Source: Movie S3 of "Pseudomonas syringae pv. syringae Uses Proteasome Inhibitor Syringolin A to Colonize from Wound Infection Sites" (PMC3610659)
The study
The authors study how the plant pathogen Pseudomonas syringae pv. syringae behaves in leaves of the wild tobacco Nicotiana benthamiana, and what the small-molecule proteasome inhibitor syringolin A (SylA), made by the bacteria, does during infection. They compare wild-type bacteria with a mutant that cannot make SylA (delta-sylC).

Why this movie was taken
It is the wild-type member of a pair (wild type and delta-sylC) filmed early after infection. Wild-type bacteria expressing GFP (green; strain most likely B728a) were infiltrated into leaf tissue at 10^8 bacteria/ml and imaged six hours later by confocal microscopy. No SylA or other chemical was added. Red is not explained for this movie; captions of related movies in the paper identify red as chloroplasts of the host cells. Single panel, no printed clock or scale bar. The movie is stated to last 200 s; 51 frames, so about 4 s apart if evenly spaced. The caption gives the frame as 512×512 µm, but this may mean pixels, since the paper gives bacteria as 1–2 µm long.

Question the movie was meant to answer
How, if at all, do individual bacteria change position in the leaf at this time after infiltration?

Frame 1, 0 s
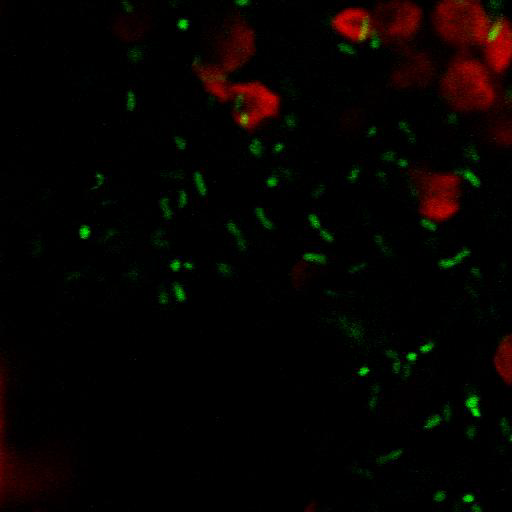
*P. syringae* is living in the apoplast, the wall-lined space between mesophyll cells, where it draws on host nutrients and faces host immunity. Each bacterium reports its position through GFP. The red bodies are probably chloroplasts, which lie in the thin cytoplasm just inside the host wall and so roughly mark where plant cells are; walls, vacuoles and air or fluid spaces are unlabelled. Wild-type bacteria can make SylA, which blocks the host proteasome and, from other work, dampens defences that depend on protein turnover. *P. syringae* also has polar flagella, so the movie asks whether bacteria swim, drift or stay attached six hours after infiltration.

For now the population is dispersed: dozens of rods lie singly or in small groups, with no dense microcolony. Several end-to-end pairs could be recently divided sisters, though one frame cannot show division. Bacteria overlapping chloroplasts probably sit above or below them, outside the host cell. Faint, blurred rods could be out of focus or moving during the scan. Rods of 1–2 µm would make the field only some tens of micrometres wide. Motility cannot be judged yet, and at 4 s intervals a fast swimmer could cross much of this field between frames.

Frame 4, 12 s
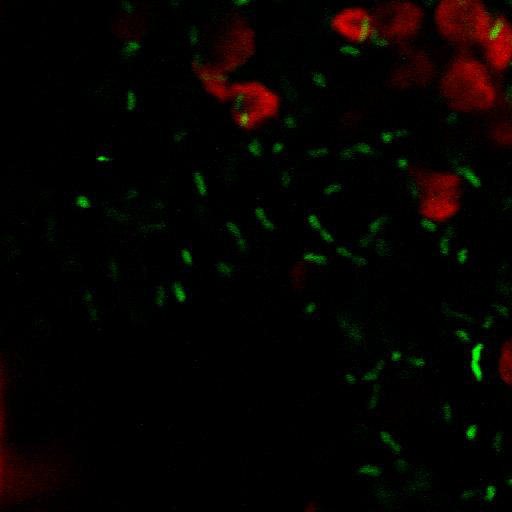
The bacteria now split into two behaviours: some are held in place while neighbours move freely through apoplastic fluid. Many rods, including several in the middle of the group and those over chloroplasts, keep both position and angle for 12 s, so they are probably attached to host walls, perhaps by pili or other adhesins. Others shift or turn at every 4 s step, in differing directions, while chloroplasts stay put, which argues against tissue drift or a single bulk flow.

A bright, long, slightly bent body beside a chloroplast swings round as a unit, probably two sisters still joined and loosely held or free. Shifts of about a body length and such turning could be Brownian motion; flagellar swimming may add to it, but loose cells cannot be tracked reliably across these gaps. Bacteria stay out of the large dark region, possibly a vacuole-filled host cell whose wall excludes them.

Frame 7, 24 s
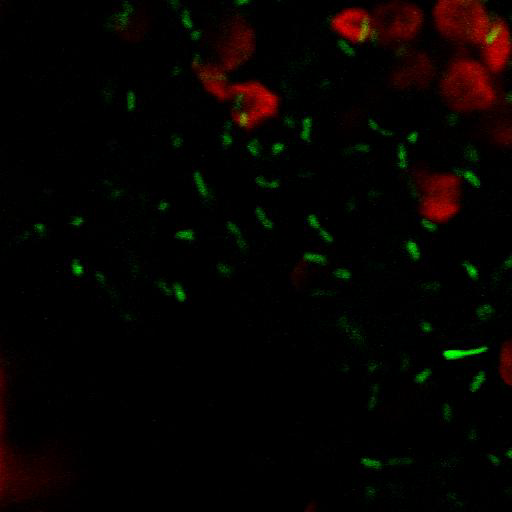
Two populations persist: anchored bacteria, and loose ones being constantly reshuffled in apoplastic fluid. The rods in the middle of the group and those over chloroplasts keep both place and angle through another 12 s, as attachment to host walls would predict. Between them, loose rods vanish and others appear at nearly every step, probably entering and leaving the thin optical section, with no shared direction.

The bright long bacterium turns through roughly a right angle in 8 s, then almost stops, while its centre moves by only a fraction of its length. A free rod a few micrometres long in water could turn this far by Brownian motion, so no flagellar push is needed. Its small net travel hints at a tether or confinement, though chance could also explain it. The tapered end at 24 s is probably tilted out of focus. When lying straight, this bacterium shows no clear constriction, so a single elongated cell is as plausible as the joined sisters suggested earlier.

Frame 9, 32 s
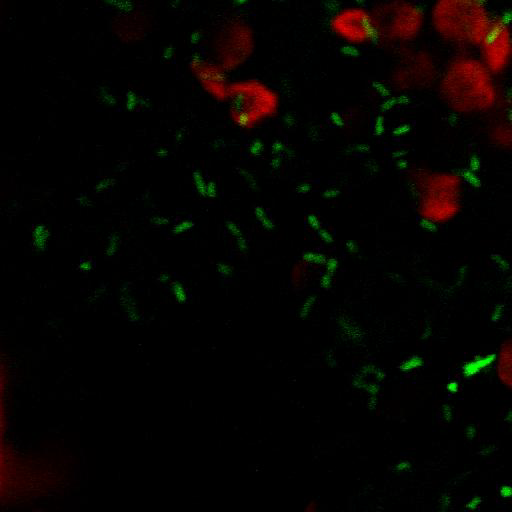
Attachment and free movement coexist, and some loose bacteria now lie against fixed ones. Several mid-group rods and the one just below the lone chloroplast hold place and angle, extending their anchorage to 32 s. By 32 s a newcomer lies against each of three fixed rods. These could be first steps of cell-to-cell adhesion or chance contacts, so only persistence would tell. One rod over an upper chloroplast changes angle, so not all bacteria there are fixed as I implied; it may have pivoted or been replaced.

The bright long bacterium has not settled: it swings, looks much shorter at 28 s, then lengthens again, as expected of a rod tipping in depth. Its centre shifts modestly toward the chloroplast, which argues against a fixed tether at its middle. Nearby, a faint hook becomes a loop above a stable stub, perhaps rods meeting end to end, or one cell smeared by moving during the scan. Directed swimming remains unproven.

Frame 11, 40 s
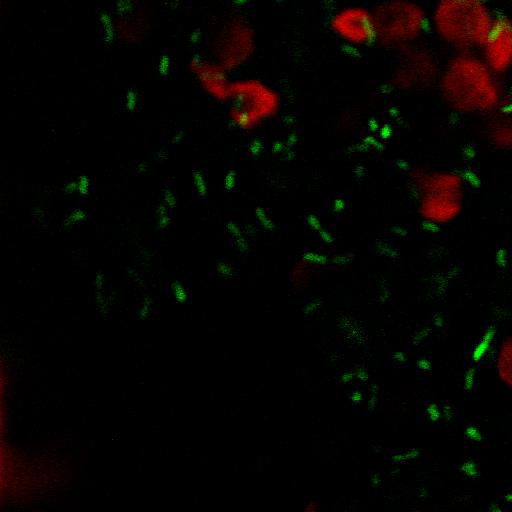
Wild-type bacteria keep mixing in the apoplastic fluid, and contact with a fixed neighbour does not stop them. The three newcomers seen lying against anchored rods at 32 s have all moved off or opened a gap by 40 s, while the rods they touched have not moved. This favours chance encounters over cell-to-cell adhesion. The mid-group rods, including one end-to-end pair, extend their anchorage to 40 s, so that pair is either sisters on one wall or two separately attached cells. Under an upper chloroplast, a rod appears to shorten and turn at 36 s, then recovers its angle without leaving its place, as a cell held at one point might.

The bright long bacterium turns more upright by 36 s, then moves by about half its length, so it is loose enough to travel. A smaller rod touches its lower end, then separates. The loop breaks into separate bodies, making it a passing arrangement or scan smear. Brownian motion still suffices for these moves; swimming remains possible.

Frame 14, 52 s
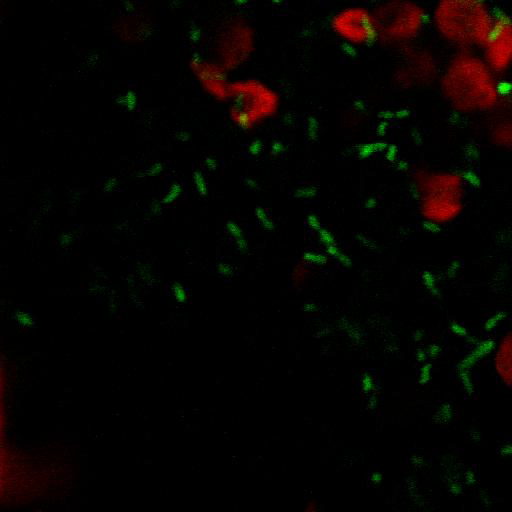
Loose wild-type bacteria still move through the apoplastic fluid, and one now meets the anchored mid-group pair end to end. The pair is unchanged at 44 s; by 48 s another rod extends its lower end, and the chain persists at 52 s. Growth is far too slow to add a cell length in 4 s, so this must be an arrival, possibly the rod that lay beside the neighbouring fixed bacterium at 44 s. A chain therefore need not be a family of sisters, and 4 s of contact cannot show adhesion.

Attachment may also leave some cells free to pivot: the rod under the upper chloroplast changes angle repeatedly, yet keeps its place, which strengthens the idea of a single-point hold.

The bright long bacterium tilts flatter, then appears dimmer by 52 s, probably shifting in depth. Its end meets a nearly stationary rod, forming a V. Brownian motion could explain these moves, while loose cells are still replaced too quickly to test for swimming.

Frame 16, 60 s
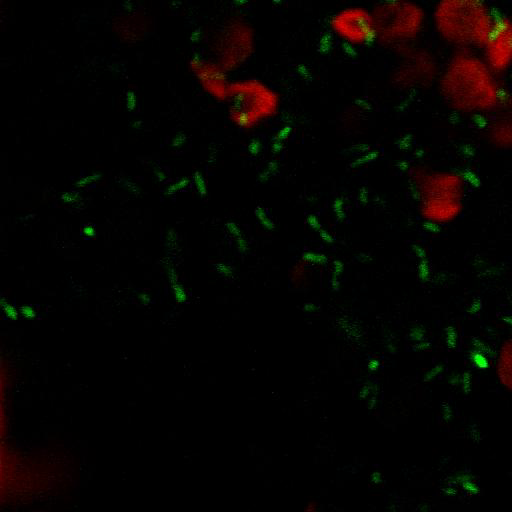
Contact with an anchored neighbour still does not capture loose wild-type bacteria. The rod that had lengthened the mid-group pair stays close at 56 s, but its upper end has swung toward the fixed bacterium beside the small chloroplast. By 60 s it stands clear of both, while pair and neighbour keep their places. The three-cell chain was therefore a passing encounter, with no sign of lasting adhesion. The pair itself has now held together for a minute, consistent with wall attachment.

The bright long bacterium is probably tipping toward end-on: it shortens by 56 s and becomes compact and very bright by 60 s, as more of its GFP lies within the optical section. Dimming at 52 s thus was no lasting departure from focus. Its V-partner stays behind, so that contact was brief too.

Elsewhere loose rods exchange in mixed directions around steady chloroplasts. This favours individual motion over bulk flow, but Brownian motion and swimming remain unseparated.

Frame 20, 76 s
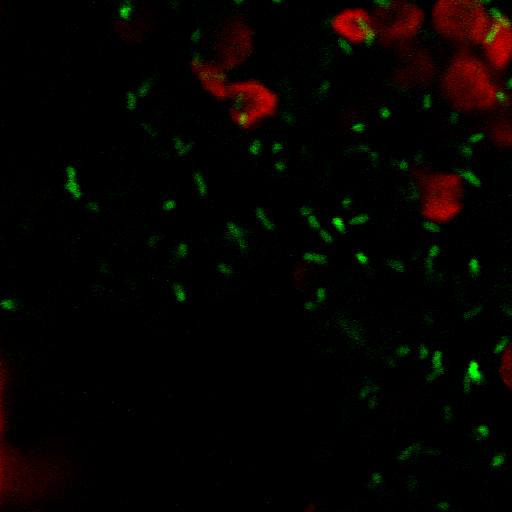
Loose wild-type bacteria keep changing places around anchored ones, but a few contacts now last. Among the crowded upper chloroplasts, a rod that met the end of an anchored one by about 60 s stays in a Y with it to 76 s. A compact body, perhaps a rod standing nearly end-on, has also held beside the chloroplast below since 60 s. Both are candidates for new attachment, though settling and a slow change of focus look alike here.

Below the lone chloroplast, two end-to-end segments bow by 64 s, become a hooked, partly faint trace at 68 s, straighten and then appear shorter by 76 s. The unit drifts only a fraction of its length while most loose neighbours are replaced. Sisters still joined at the septum could flex like this; a weak tether could explain the slow drift.

Newcomers lie alongside the mid-group pair, across its upper end, then at its tip, without displacing it, and none of these contacts lasts.

The very bright bacterium turns flat at 64 s, then looks long and bent at 72 s. This fits tipping, but by then it meets or overlaps a steady rod, so its apparent length may include that neighbour. Brownian motion still suffices.

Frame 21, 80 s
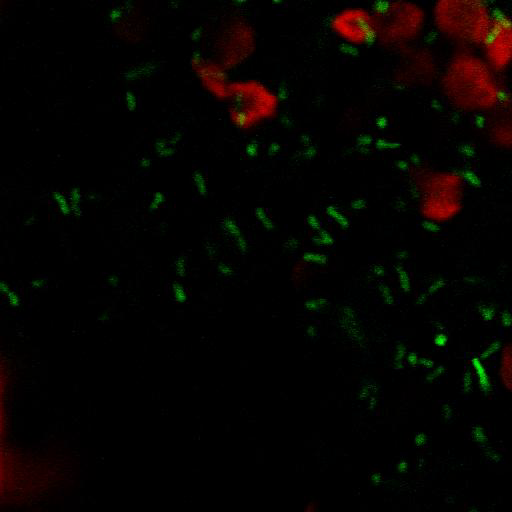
Loose wild-type bacteria again move by about a body length or more within 4 s, while anchored ones hold. The very bright bacterium has come clear of its steady neighbour and lies flat as a straight rod. The bend at 72 s therefore probably did include that neighbour. Its uniform outline, longer than most nearby rods and without a visible waist, favours one elongated cell, perhaps approaching division, over joined sisters.

The flexing pair has left its place below the lone chloroplast. A two-segment rod just over a body length away could be the same unit, but a replacement is equally plausible. If it is the same pair, the weak tether I suggested at 76 s has failed or never existed.

The mid-group pair holds place to 80 s, although a newcomer now crosses its lower end and the one at its upper tip has gone. Two held rods below the ring-shaped chloroplast nearest the group, steady until 76 s, shift sideways together by about a sixth of a body length. Most other fixed rods stay put, so the field as a whole has not drifted; the surface carrying those two may have moved. Brownian motion remains sufficient; swimming is neither shown nor excluded.

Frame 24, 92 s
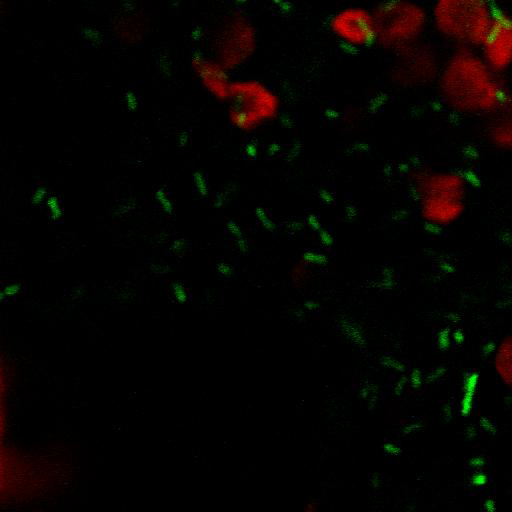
Loose wild-type bacteria keep turning in three dimensions through apoplastic fluid, while anchored ones hold. The very bright bacterium swings through roughly 50–60° by 84 s, becomes compact and irregular at 88 s, and lies flat and long again by 92 s. A tip toward end-on and back would look like this, although faint extensions at 88 s may be neighbours. At about twice the length of many neighbours, with a slight kink near its middle at 92 s, it could be joined sisters after all, so I leaned too far toward a single cell at 80 s.

The mid-group pair loses its crossing newcomer and remains in place to 92 s. A faint pair deeper or shallower in the tissue also holds its place, suggesting that attachment is not limited to the focal plane.

Below the lone chloroplast, the possible flexing pair forms a hook at 84 s, then can no longer be followed. Such rapid replacement still leaves swimming and Brownian motion unseparated.

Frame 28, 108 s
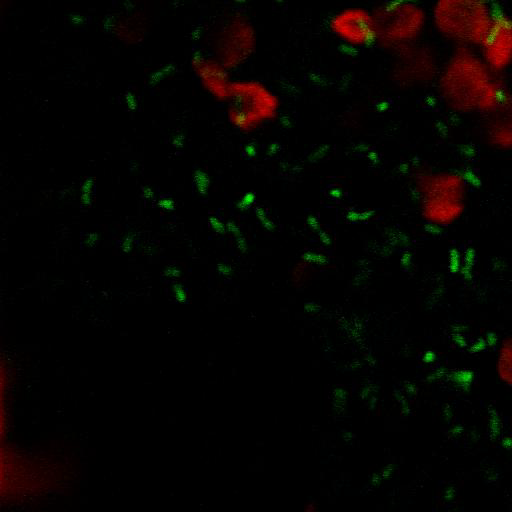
Loose wild-type bacteria keep exchanging through the apoplastic fluid, while the brightest one tumbles almost in place. It shortens into a compact, intense body by 96 s, lies longer at 100 s, then is compact again at 104 and 108 s, as expected of a rod repeatedly tipping toward end-on. Its centre wanders by no more than about its own length in 16 s. A larger rod diffuses more slowly, but its long stay in the thin optical section also suggests loose confinement, perhaps near a wall. It is evidently not swimming steadily away. The U shape at 100 s probably includes a faint neighbour, so it cannot settle one cell versus two.

The anchored mid-group pair forms a Y with a newcomer at 104 s, then stands alone at 108 s, another brief contact. Below the lone chloroplast, two rods meeting in a V at 104 s may be the two lying parallel at 108 s, though replacement is possible. The faint fixed pair and several wall-held rods persist.

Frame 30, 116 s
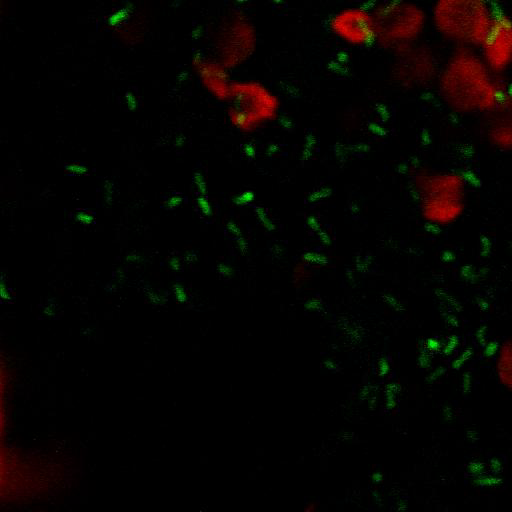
Loose wild-type bacteria still turn and regroup within 4 s, and the brightest one is now lost among its neighbours. At 112 s its place holds a bent three-part chain with a compact bright rod beside it, and by 116 s separate rods. Any of several could be the former long cell, so the confinement I suggested at 108 s cannot be tested further.

Below the lone chloroplast, the two parallel rods stay side by side while both tilt at 112 s, but no such pair remains at 116 s. Left of the mid-group pair, one rod goes from oblique to upright, touching its fixed neighbour, then nearly flat, with little net travel; a one-point hold or free tumbling could do this. Farther left, two rods separate at 112 s lie end to end at 116 s, another chain made by meeting, not division.

The mid-group pair, faint pair and other wall-held rods persist. No shared direction appears, so individual motion continues, with Brownian motion and swimming still unseparated.

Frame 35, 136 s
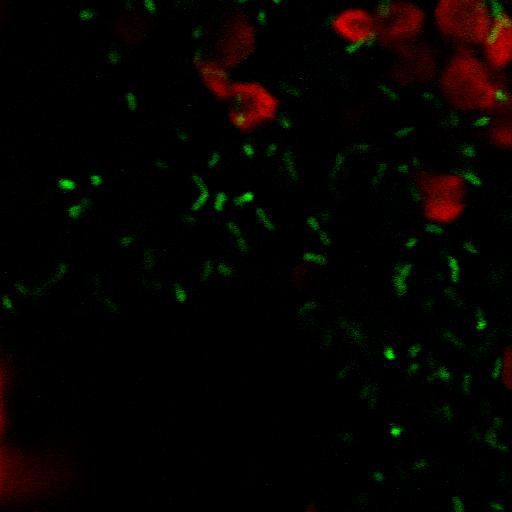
Loose wild-type bacteria keep moving in mixed directions, but some now settle. The bright rod left of the mid-group pair that turned between 108 and 112 s keeps the place and angle it took at 116 s in every frame to 136 s. It was moving in view beforehand, so this is a true arrival, probably attaching to a wall, and not a hidden cell coming into focus.

Farther left, the end-to-end rods from 116 s crowd with other cells at 124 s, then form a bent chain that becomes a clear chevron by 132 s. Its upper rod sits where one has been anchored since 0 s and leans over by roughly 15° while its base stays put. The lower rod could be the earlier partner or a replacement after 124 s.

Beside the ring-like chloroplast, the rod that had lain over its edge vanishes after 124 s as an oblique rod appears by 128 s, with one end at the same spot. The held cell has probably swung about that end, though replacement is possible. The oblique rod stays to 136 s.

The faint pair is obscured around 120–124 s but is still there at 136 s, and the mid-group pair holds. At far left, a faint arc several body lengths long appears at 136 s: several rods in line, or a fast-moving cell smeared during the scan.

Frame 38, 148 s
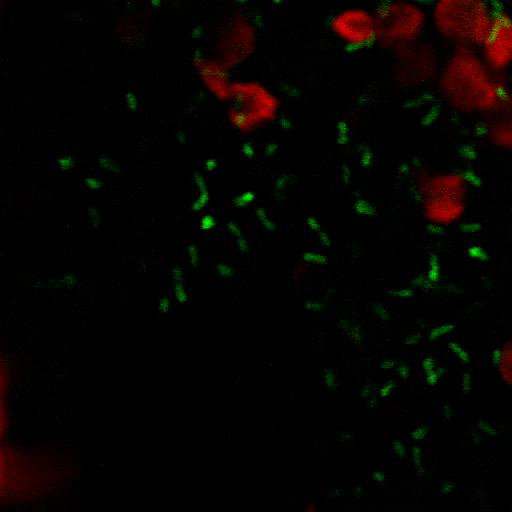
Wild-type bacteria keep moving around a stable attached population, and some contacts now outlast passing encounters. Left of the mid-group pair, the chevron holds to 148 s. Its upper rod swings back to about the angle it had held before its partner came, with its base in place, as a wall-held cell free to pivot would do; the lower limb barely moves and may now be held too. The bright rod that settled beside it also keeps its place and angle.

Farther down, a nearly stationary rod meets a newcomer in a V at 140 s, and from 144 s the two lie end to end. Adhesion, or separate attachment to one wall, could stabilise such contacts. The oblique rod beside the ring-like chloroplast also remains.

Other contacts stay brief: a rod parallel to the mid-group pair at 140 s has gone by 144 s. The far-left arc disappears within 4 s, so it was no stable chain, but no swimmer can be followed from it. Brownian motion and swimming remain unseparated.

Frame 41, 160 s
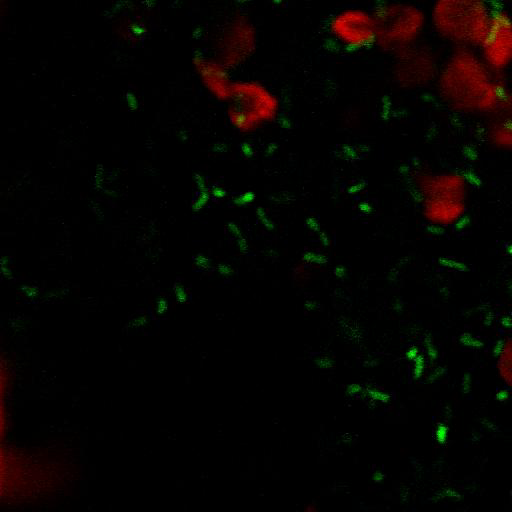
Loose wild-type bacteria keep tumbling through apoplastic fluid, while recent settlers stay where they stopped. The bright rod left of the mid-group pair has now held place and angle from 116 to 160 s, and the oblique rod beside the ring-like chloroplast from 128 to 160 s. The mid-group pair, the faint pair and the chevron also hold. A rod comes alongside the chevron's lower limb by 152 s, then is compact near its bend by 160 s, without displacing it.

The lower end-to-end pair has come apart: only its lower member remains at 160 s, so I was too quick at 148 s to count this among the more stable contacts.

Toward the lower right, a bright rod seen at 152 s turns by nearly a right angle by 156 s. If it is the same cell throughout, it shifts about one body length per step in roughly the same direction. Sustained swimming, from other work many body lengths per second (about 32 µm/s in the related P. putida in liquid [PMC9765564]), would take it much farther. Two steps fit Brownian motion or slow local drift, and other loose cells could still swim unseen between frames.

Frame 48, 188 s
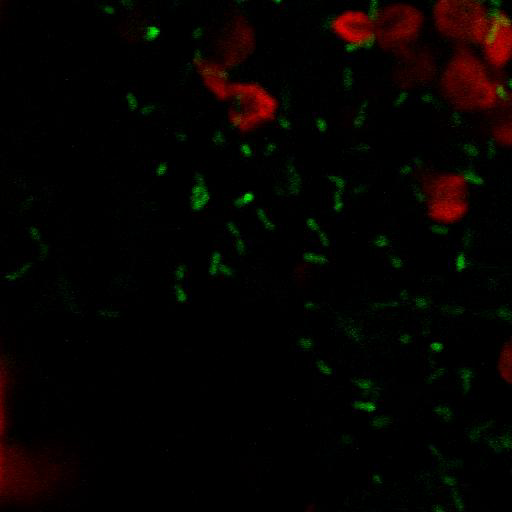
More wild-type bacteria settle while others keep mixing: two rods arrive along the edge of the large dark region and stay. One lies flat there at 160 s, or is replaced, then an oblique rod holds position and angle from 164 to 188 s. A second appears just above it by 176 s and also holds. These are better candidates for new attachment than the passing contacts, and their place fits a host wall bounding that region. Whether pili or other adhesins hold them is a guess; in a related P. syringae, type IV pili promote adherence to leaf surfaces [PMC4687649].

Left of the mid-group pair, a newcomer reaches a dim rod anchored since 0 s, lies across it at 164 s, and forms a V with it from 168 to 188 s. The chevron persists to 184 s, then merges in outline with an arriving cell. The bright settled rod and the mid-group pair hold.

Toward the lower right, several loose rods crowd together at 164–168 s but disperse by 176 s, while two dim rods beside them stay fixed. Proximity alone therefore does not aggregate these cells. Brownian motion and swimming remain unseparated.

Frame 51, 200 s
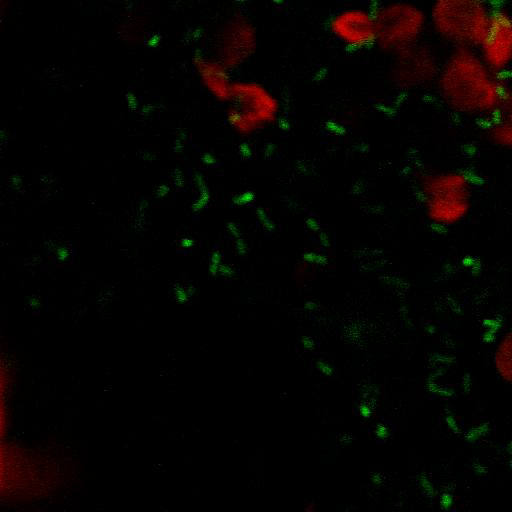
Six hours after infiltration, wild-type bacteria remain both attached and mobile in the apoplast. The chevron emerges intact as its visitor separates by 192 s, so that contact too was transient. The lower V, the bright settled rod and the oblique rod beside the ring-like chloroplast persist. Both newcomers along the dark region's edge also stay, strengthening the case for recent wall attachment, though the upper one wobbles slightly. The mid-group pair keeps its place across the full 200 s, but its lower member has faded to about half, more than other anchored rods, so it is probably tipping or sinking out of the optical section.

Toward the lower right, two rods turn and shorten into compact bodies by 200 s, while their centres move less than a body length. If they are the same cells throughout, one-point holds or Brownian tumbling could explain it.

Other loose rods are still replaced within 4 s, in no shared direction. Faint curved traces at 196 and 200 s could be swimmers smeared during scanning or rods in line. This movie therefore shows local mixing and likely attachment, without proving swimming; whether SylA affects either needs the delta-sylC comparison.

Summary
Wild-type *P. syringae* lives between host cells as two coexisting populations: attached bacteria, probably on mesophyll walls, and loose ones moving in apoplastic fluid. Several rods, including the mid-group pair, hold place from 0 to 200 s, some while pivoting or wobbling. Between them, loose rods turn, travel or are replaced within about 4 s, in no shared direction. The brightest long rod, over twice the ordinary length, tumbled repeatedly until it was lost among neighbours at 116 s.

Most contacts were brief, such as the three-cell chain at 48–52 s. A few bacteria settled and stayed to 200 s: two among the upper chloroplasts by about 60 s, a bright rod left of the mid-group pair at 116 s, the chevron's lower limb by 132 s, one arm of a V at 164–168 s, and two along the dark region's edge by 164–176 s. The bright rod was seen moving before it stopped, so it is the clearest arrival. The chevron and the V each formed on a rod already anchored. The oblique rod beside the ring-like chloroplast from 128 s was probably a held cell that swung round. No dense microcolony formed, and no division was followed. Attachment would keep bacteria near host cells, while loose cells can reach new sites.

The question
Individual bacteria differ: some stay fixed for 200 s, while many others rotate, move about a body length or more within 4 s, or enter and leave the optical section. The movie answers this clearly for mixed fixed and mobile behaviour, but only partly for mechanism. The frames at 0, 40, 80, 136 and 200 s show the stable mid-group pair among changing neighbours. The bright long rod, probably the same cell, lies several ordinary body lengths away at 40 s and has turned again by 80 s. What can still be matched of the loose population after 4 s lies within about one body length, about equally in all directions, which argues against bulk flow. In the authors' film of wild-type bacteria in a hanging droplet, such short-range matching is largely lost within 2 s. Many loose cells in the leaf therefore move less freely than those in the droplet, as Brownian motion or confined swimming would allow; cells that vanish between frames could still be swimmers. In the delta-sylC companion film, tight stationary clusters coexist with loose, moving rods. One field of each strain cannot show whether SylA causes the difference.

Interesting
1. Host surfaces may deform slowly. Two rods below the ring-shaped chloroplast nearest the mid-group stay still until 76 s, jump together by about a sixth of a body length, then creep to about half a body length by 200 s. The lone chloroplast and a rod below it shift the opposite way by nearly as much, with one small jump at 172–176 s. Opposite shifts disfavour stage drift; walls could be relaxing after infiltration. Confidence is moderate, since focus drift could contribute. Test with a wall stain, z-stacks and mock infiltration.

2. Attachment may still be increasing. Arrivals that stayed, from about 60 s onward, outnumber the few losses from anchored places, suggesting ongoing recruitment from the loose pool, sometimes onto rods already held. Confidence is moderate for the bright rod followed into place and low for the trend: numbers are small, and cells may simply enter focus. Track residence times in three dimensions, comparing pilus and adhesin mutants.

3. Faint curved traces could be rapid swimmers. Arcs at 136, 196 and 200 s could be cells smeared during scanning or rods in line. The droplet film shows many long, wavy traces of this kind. Confidence is low. Film at tens of frames per second and compare a flagellar mutant with killed bacteria.

